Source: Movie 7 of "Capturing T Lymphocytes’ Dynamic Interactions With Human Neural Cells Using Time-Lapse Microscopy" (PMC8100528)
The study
The authors culture activated human CD8 T cells from blood donors with primary human fetal astrocytes or neurons, film them by spinning-disc confocal microscopy, and track how the T cells move, with or without IL-1β pretreatment of the neural cells.

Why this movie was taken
It is a close-up example of one of several T cell behaviour classes that the authors sorted by eye on astrocytes. T cells (green) were labelled with CFSE; astrocytes (magenta, drawn as a transparent surface) with Cell Tracker Orange CMRA. Both are computer-reconstructed 3D surfaces made from z-stacks, not raw fluorescence. Single panel, tilted 3D view in a box; gridlines 10 µm. One image per minute, played at 3 frames/s; the printed relative clock runs from 34 to 45 min. The legend does not say whether these astrocytes were IL-1β-treated. The class is assigned from the file number and legend order.

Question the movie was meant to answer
What shapes do the T cells take over these minutes, do they move, and how are they positioned relative to the astrocytes?

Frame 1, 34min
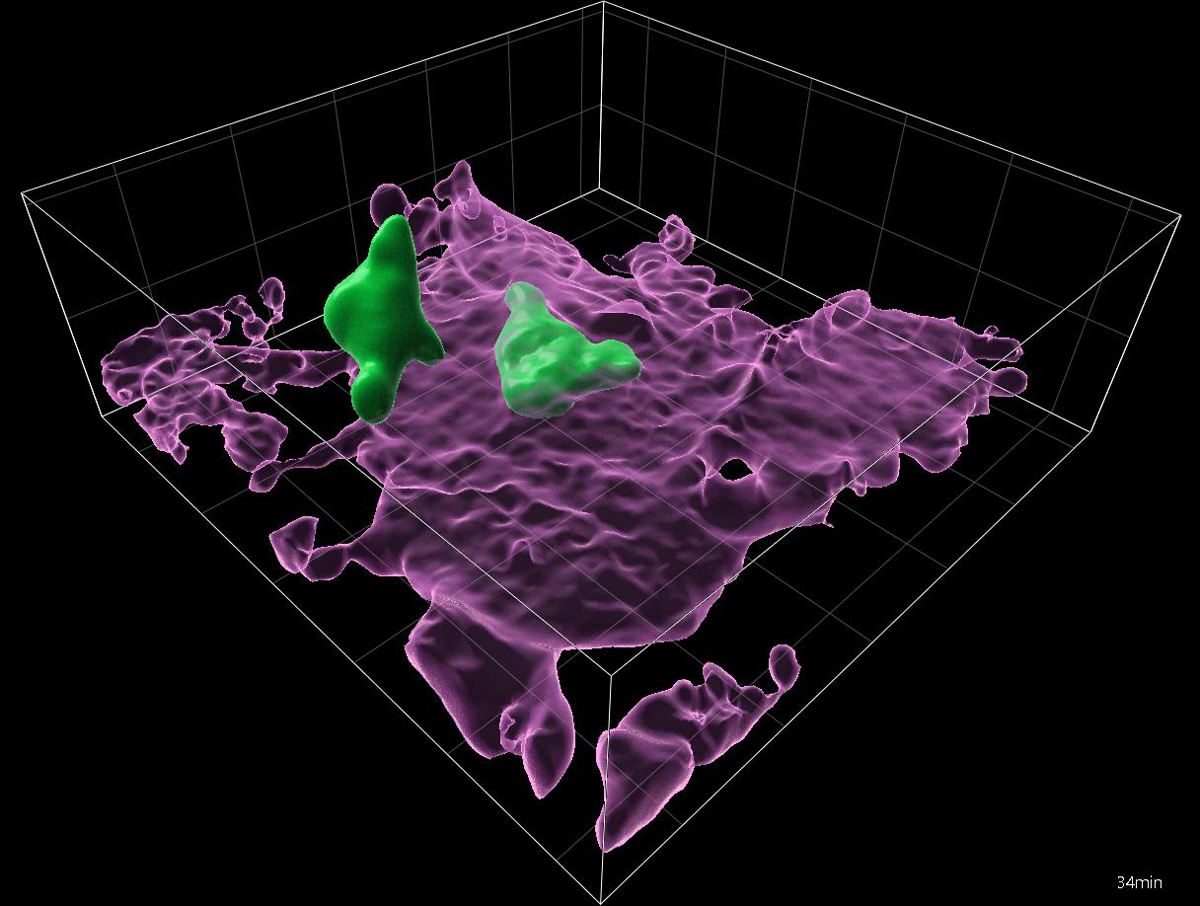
Activated human CD8 T cells are meeting a layer of fetal astrocytes, the flat, process-bearing glia that T cells encounter when they enter inflamed brain. Activated T cells move by amoeboid crawling: actin polymerisation pushes out protrusions, myosin II contraction pulls the body and rear along, and integrins such as LFA-1 can grip ligands such as ICAM-1 on the partner cell. In other work, IL-1β raises such adhesion molecules on astrocytes, but the treatment here is not stated. The movie asks whether these T cells change shape, travel or stay put, and on which side of the astrocyte they sit.

At 34 min both T cells are polarised and lobed rather than round, which suggests active cortical actin. One, at the astrocyte's margin, has a bulging body with tapered or knob-like extensions at its ends and a smaller side projection; its surface is unobscured, so it lies outside or above the sheet. The other has a broad body with two blunt arms and is veiled by the transparent astrocyte surface, so it probably lies beneath or is partly enfolded by the astrocyte. Surface reconstruction could blur that boundary, and a single frame cannot show movement. The astrocyte itself is spread thin, with ragged processes at its edges.

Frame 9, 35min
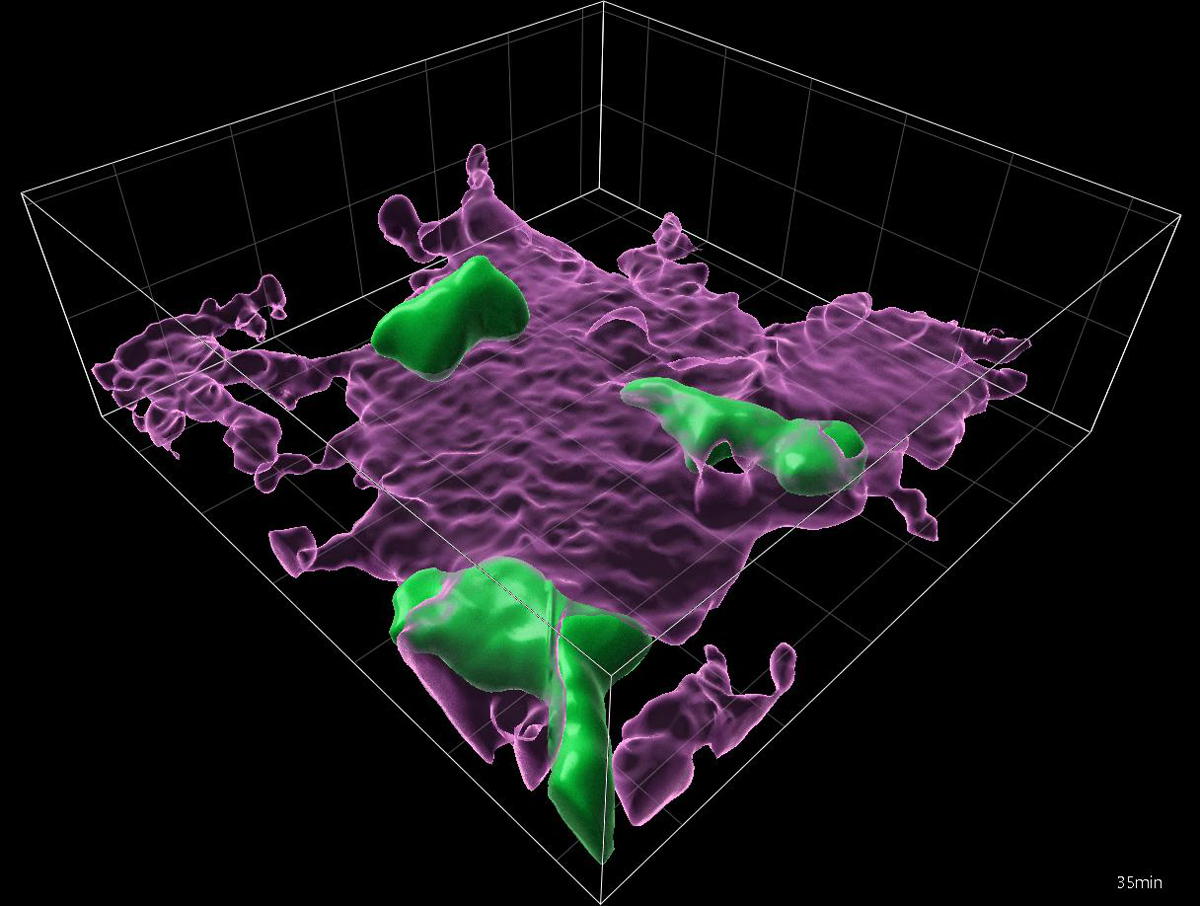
The T cells are remodelling and moving much faster than the astrocyte, whose sheet keeps its outline, as expected for amoeboid crawling over a stable partner. The marginal T cell has probably drawn in its tapered ends and moved onto the sheet as a compact, two-lobed body, still largely uncovered. The formerly veiled cell has left its place. Its likeliest successor is the elongated cell about two gridlines away, roughly 20 µm in one minute. That is fast even for an activated T cell, and one-minute sampling leaves both identities uncertain.

The elongated cell is veiled except where the astrocyte's existing hole, and a new gap at its far end, expose it. This strengthens the case that it lies beneath the sheet. A large T cell mass, perhaps more than one cell, has newly appeared at the near edge, partly covered by an astrocyte fold. It reaches the imaged volume's boundary, so it probably came in from outside.

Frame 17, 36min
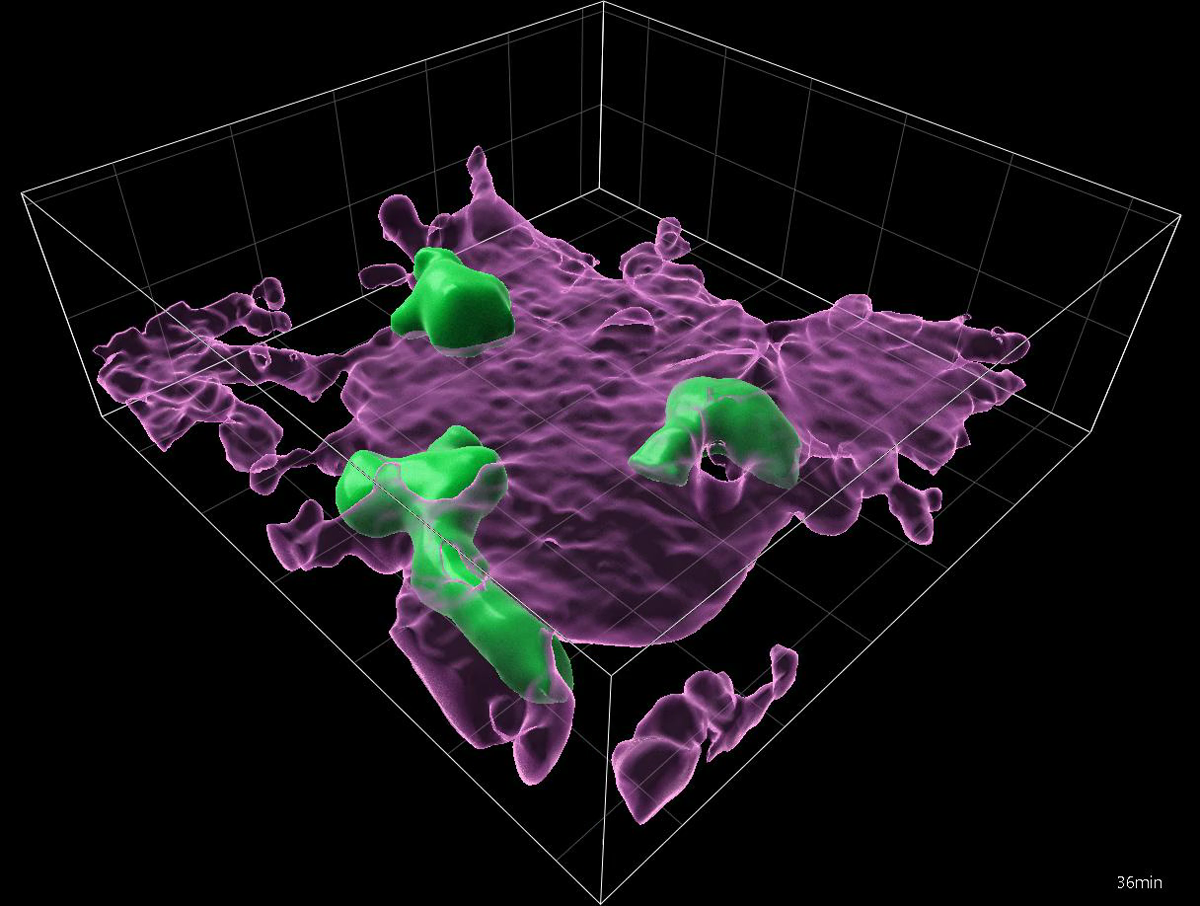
The T cell at the near edge is now crawling inward across the astrocyte, and it has taken on a strongly polarised shape. A broad, three-lobed end has advanced roughly 10 µm onto the sheet, while a narrower body trails behind and has withdrawn from the volume boundary. This suggests actin-driven lobes at the front with myosin II probably pulling in the rear. The mass now looks like one continuous cell, although a second may have left. Its front lobes are largely exposed on top, but its underside and trailing body remain veiled, so it appears to straddle the astrocyte surface, perhaps squeezing out from under the fold.

The elongated cell has pulled in its far end and bent into an arch around the astrocyte's persistent hole, still mostly veiled. The gap at that far end has closed, so it was a brief opening or a reconstruction effect. The uncovered cell stays compact, extending short knobs with little net travel.

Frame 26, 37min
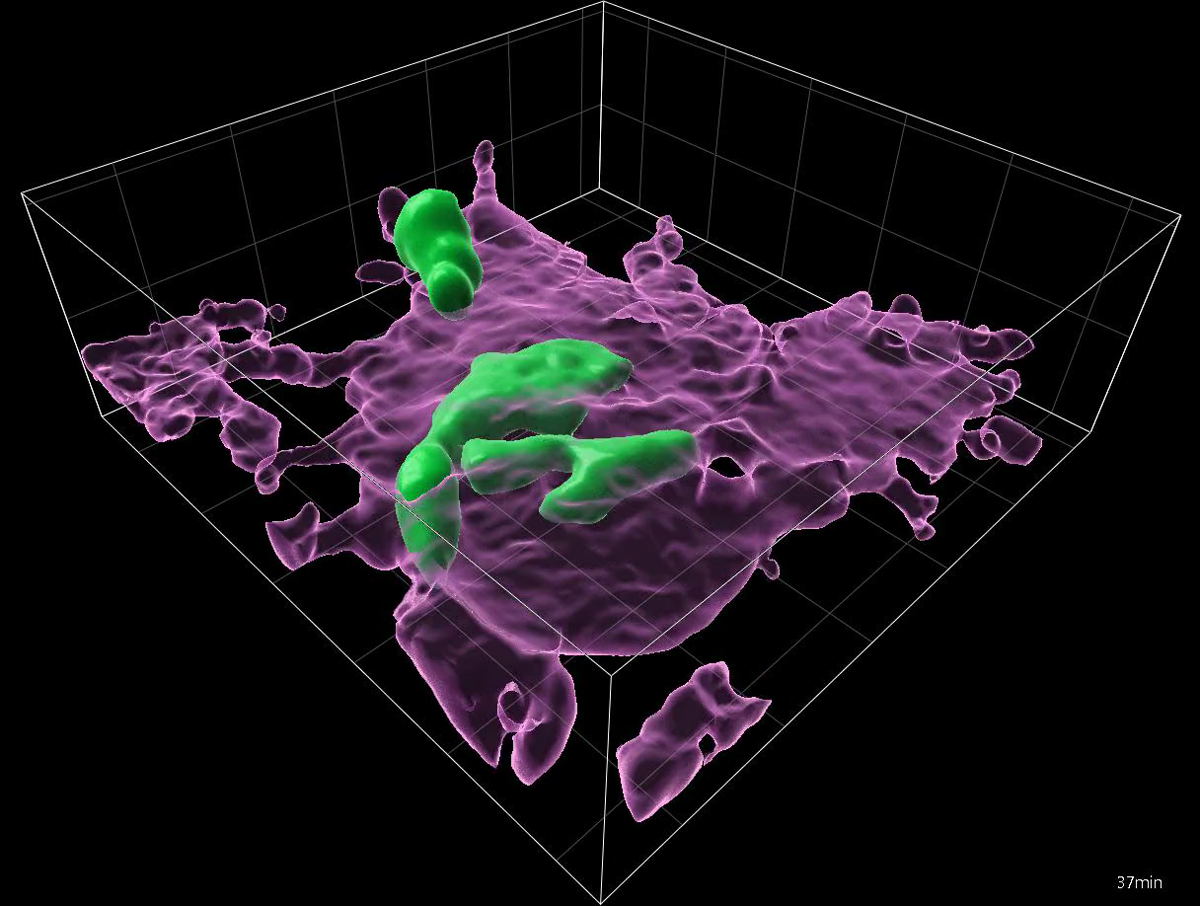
The near-edge T cell is burrowing deeper into astrocyte territory. Its front has stretched roughly 10–15 µm further inward as a long, curved body, while its rear has been drawn out of the outlying fold. Front extension with rear withdrawal is what coordinated actin protrusion and myosin II contraction would produce. The advancing front now looks thinly veiled, and only a knob near the astrocyte's edge is clearly exposed. That weakens my earlier idea that this cell was squeezing out on top; it more likely passes beneath or within folds of the sheet.

The arched cell has probably left the persistent hole and moved toward this neighbour, becoming a slender, three-armed cell still under a veil. Its branching suggests several competing protrusions, perhaps probing a confined space. The hole remains roughly in place, so the astrocyte was not dragged along. The uncovered cell has lengthened and shifted toward the margin, touching the sheet mainly at one end.

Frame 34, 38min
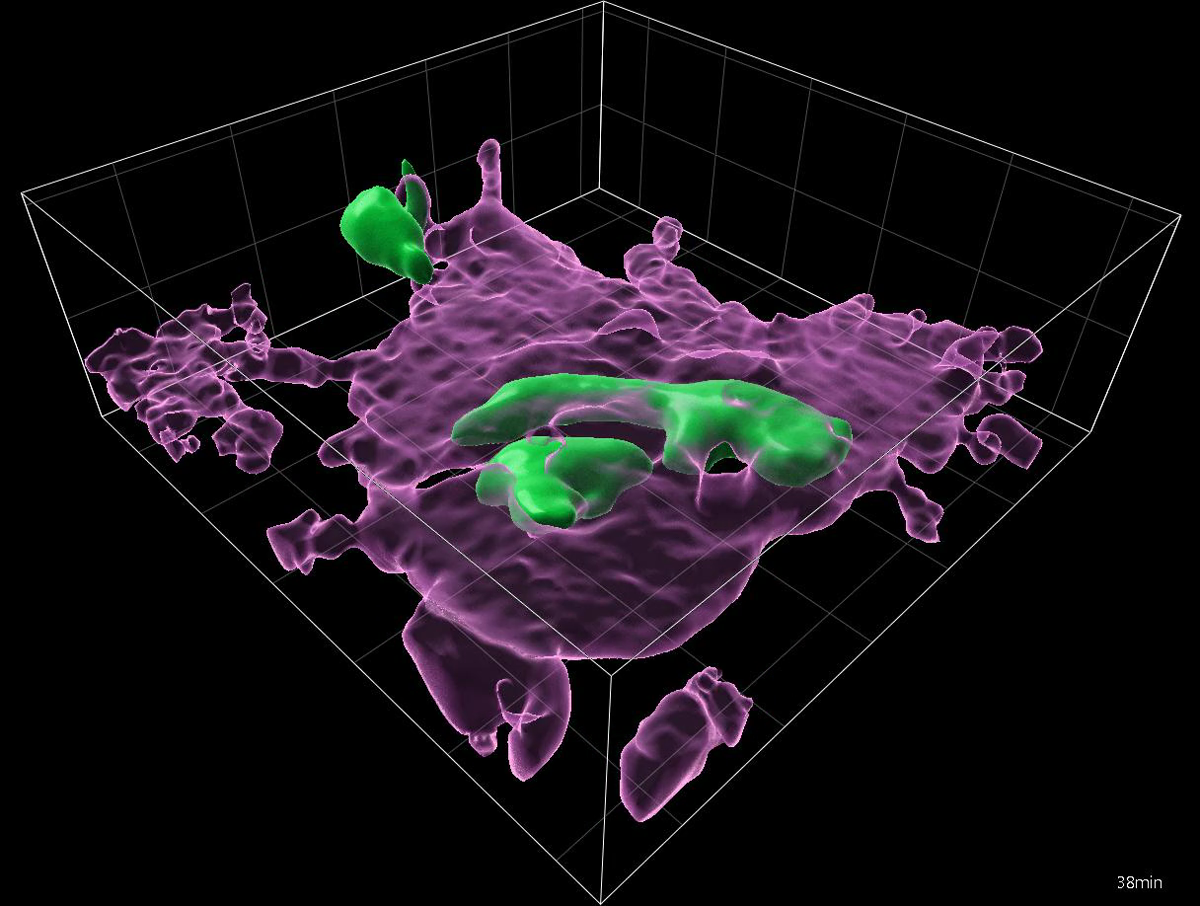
The T cells beneath the astrocyte are still rearranging rapidly, while its sheet and persistent hole stay broadly in place. The near-edge T cell has probably pulled its rear clear of the fold and stretched to about 30 µm, with a lobed front advancing roughly 15 µm to the hole. Part of that lobed end shows through the hole and most of the body is veiled, supporting passage beneath the sheet. The three-armed cell has probably contracted into a compact body, with one lobe now poking out through an irregular opening. However, these neighbours could have exchanged positions, or the long surface could contain two touching cells.

A narrow slit has opened in the sheet where the near-edge T cell's bare knob sat a minute ago, and it runs toward the compact cell. The slit is therefore probably the gap that the knob occupied, not yet closed after the T cell left, although surface reconstruction could also leave one. At the margin, the uncovered cell has moved outward, keeping a tapered end against the sheet. A thin T cell projection lies alongside an astrocyte process there, perhaps maintaining adhesion as the body shifts.

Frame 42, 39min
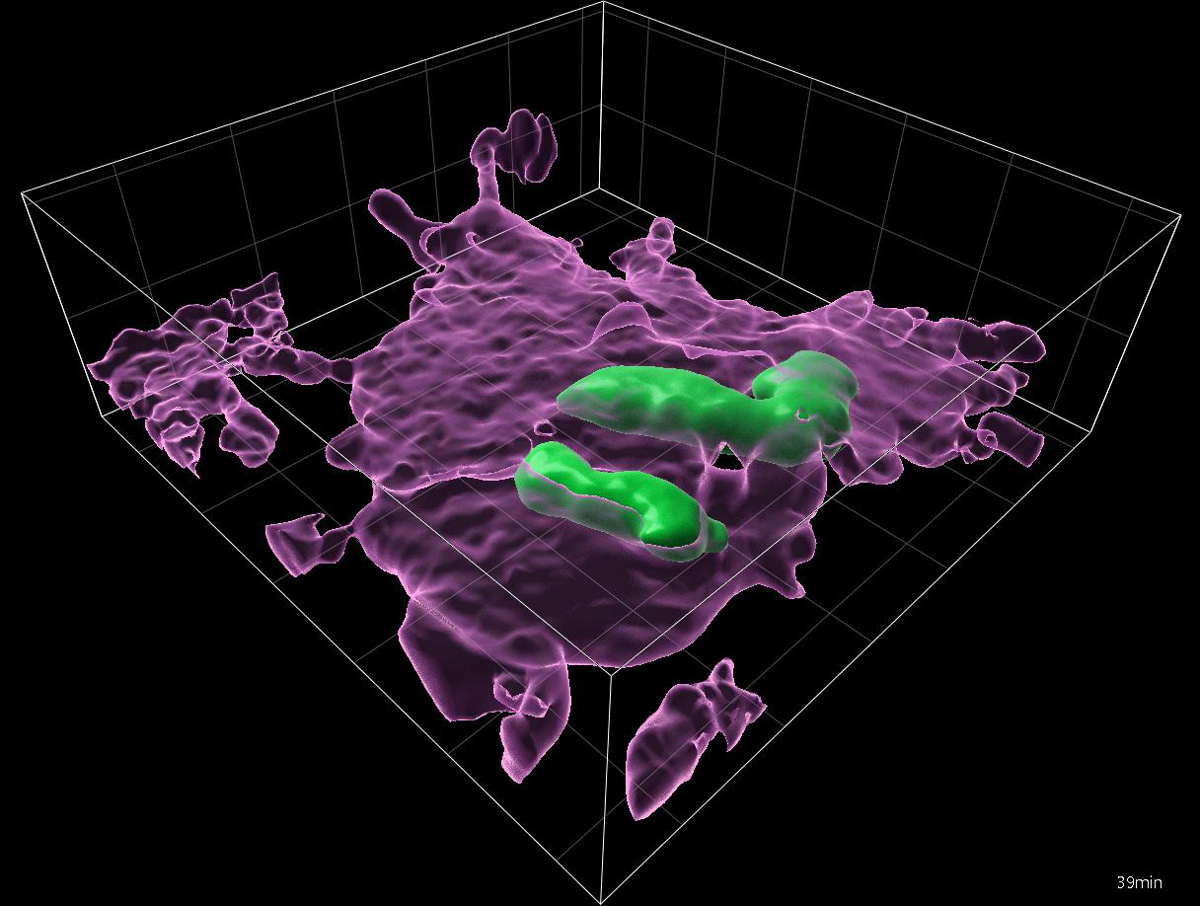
The T cells are still crawling through tight spaces in the astrocyte while its main sheet holds its form. The compact cell has stretched into a rod about 17 µm long with a small knob at one end. Its upper face is now bare, and astrocyte membrane cups its near side, so it is probably rising through an opening or lying in a trough. The adjacent slit has narrowed to a seam leading to this cell, which fits a flexible fold yielding and closing around it, though reconstruction could contribute.

The long neighbour has drawn in its tapered end by roughly 10 µm, and its opposite end has turned into a bulky, veiled lobe beyond the persistent hole. Myosin II contraction could be driving cell contents toward that lobe, although two touching cells remain possible.

The marginal T cell and its projection are gone. It probably detached and left the volume, ending a contact that was in view for about four minutes. On the same margin, a single astrocyte process has sprouted a swollen, lobed cluster at its tip. This lies about 15 µm from where the T cell was, so ordinary edge remodelling is as likely as a response to contact.

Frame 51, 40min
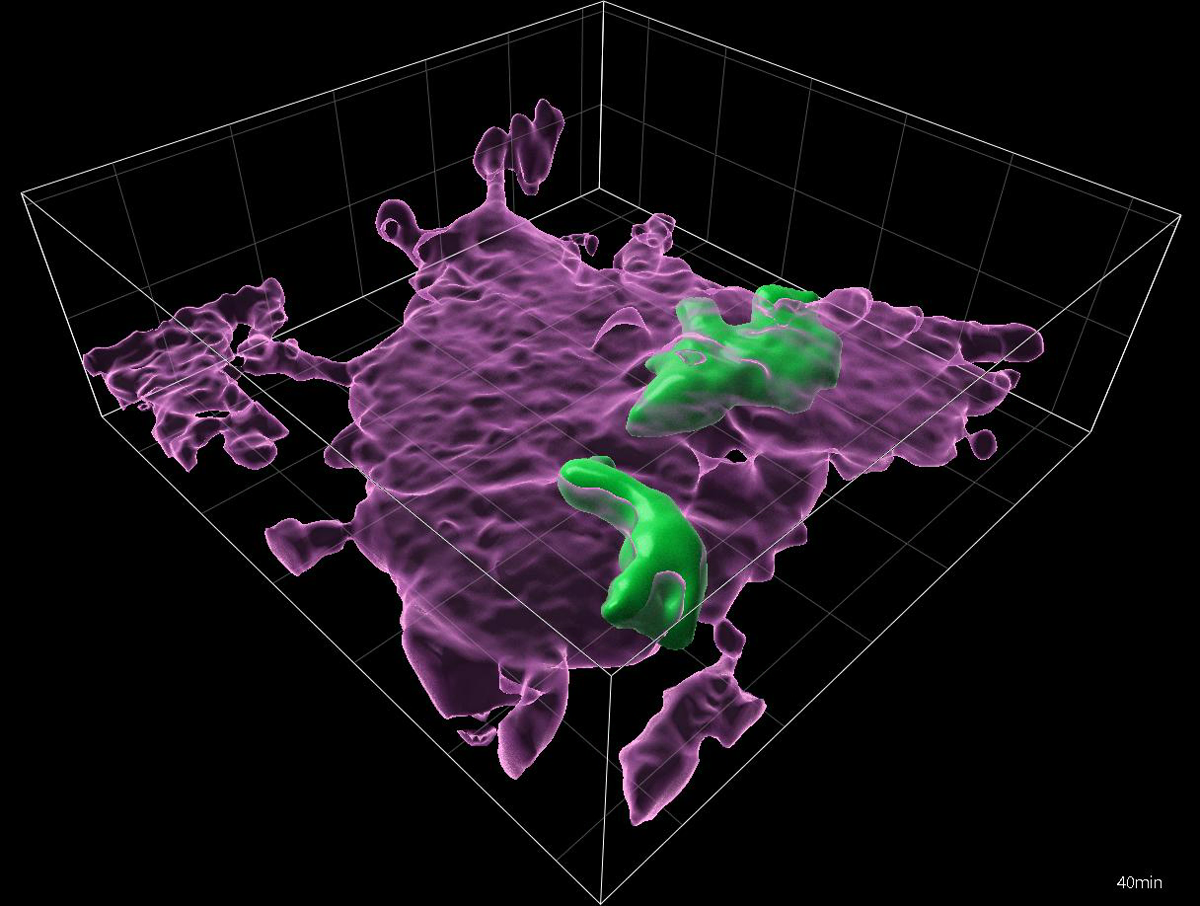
The two T cells are separating and taking on different shapes while the astrocyte sheet stays largely in place. The rod has bent and pushed roughly 10 µm toward the sheet's near margin. It broadens there into a forked end, while a narrow tail remains in the astrocyte trough. A wide, lobed front drawing a thin rear behind it fits amoeboid crawling. Most of its upper surface is now bare, but an astrocyte flap covers part of the fork and membrane still cups the tail, so the cell seems threaded through folds, partly above and partly below the sheet.

The long neighbour has drawn in its tapered end again and spread into a broad body with several lobes, shifted away from the persistent hole. It is mostly veiled, but one lobe emerges bare at the sheet's far side, perhaps a protrusion finding an exit; two touching cells remain possible. The hole persists without a T cell against it and the slit has largely closed, so the astrocyte probably yields locally and recovers.

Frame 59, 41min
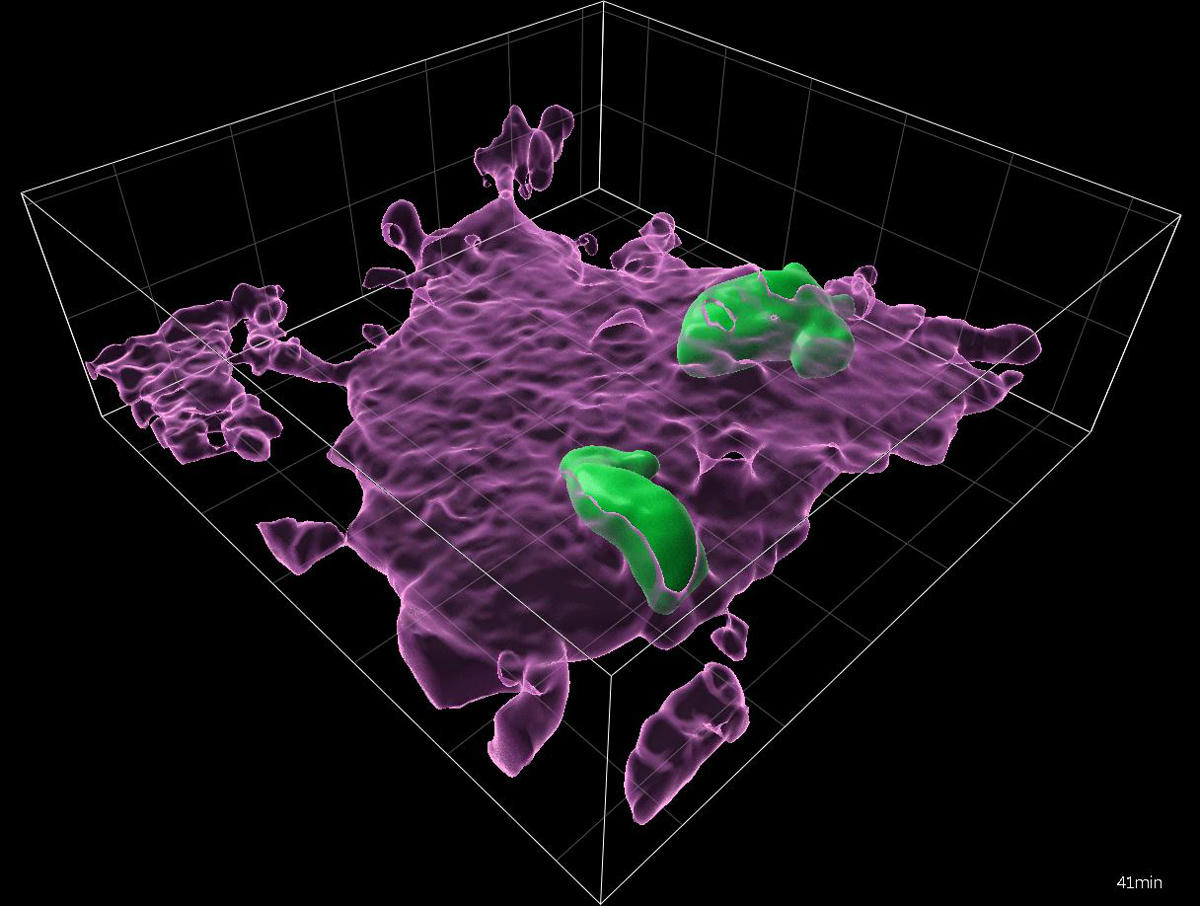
The near T cell has stopped advancing toward the margin and is reorganising its polarity. It has pulled in its forked end, leaving a smooth, tapered crescent, while a blunt arm has appeared at its opposite, inner end, pointing toward the persistent hole. Actin assembly has probably collapsed at the fork and restarted at the former tail, so my reading of the fork as a lasting front now looks wrong. The body has barely travelled. Astrocyte membrane lines both flanks and wraps the tapered tip, leaving only the upper face bare, which suggests that the cell lies in a fitted groove rather than simply above or below the sheet.

The far T cell has withdrawn its pointed lobe by somewhat less than 10 µm and gathered into a thicker arch with two blunt ends, probably through myosin II contraction. It remains mostly veiled, though its far side is more exposed, consistent with gradual emergence there. Two touching cells remain possible. The astrocyte's hole and main outline persist.

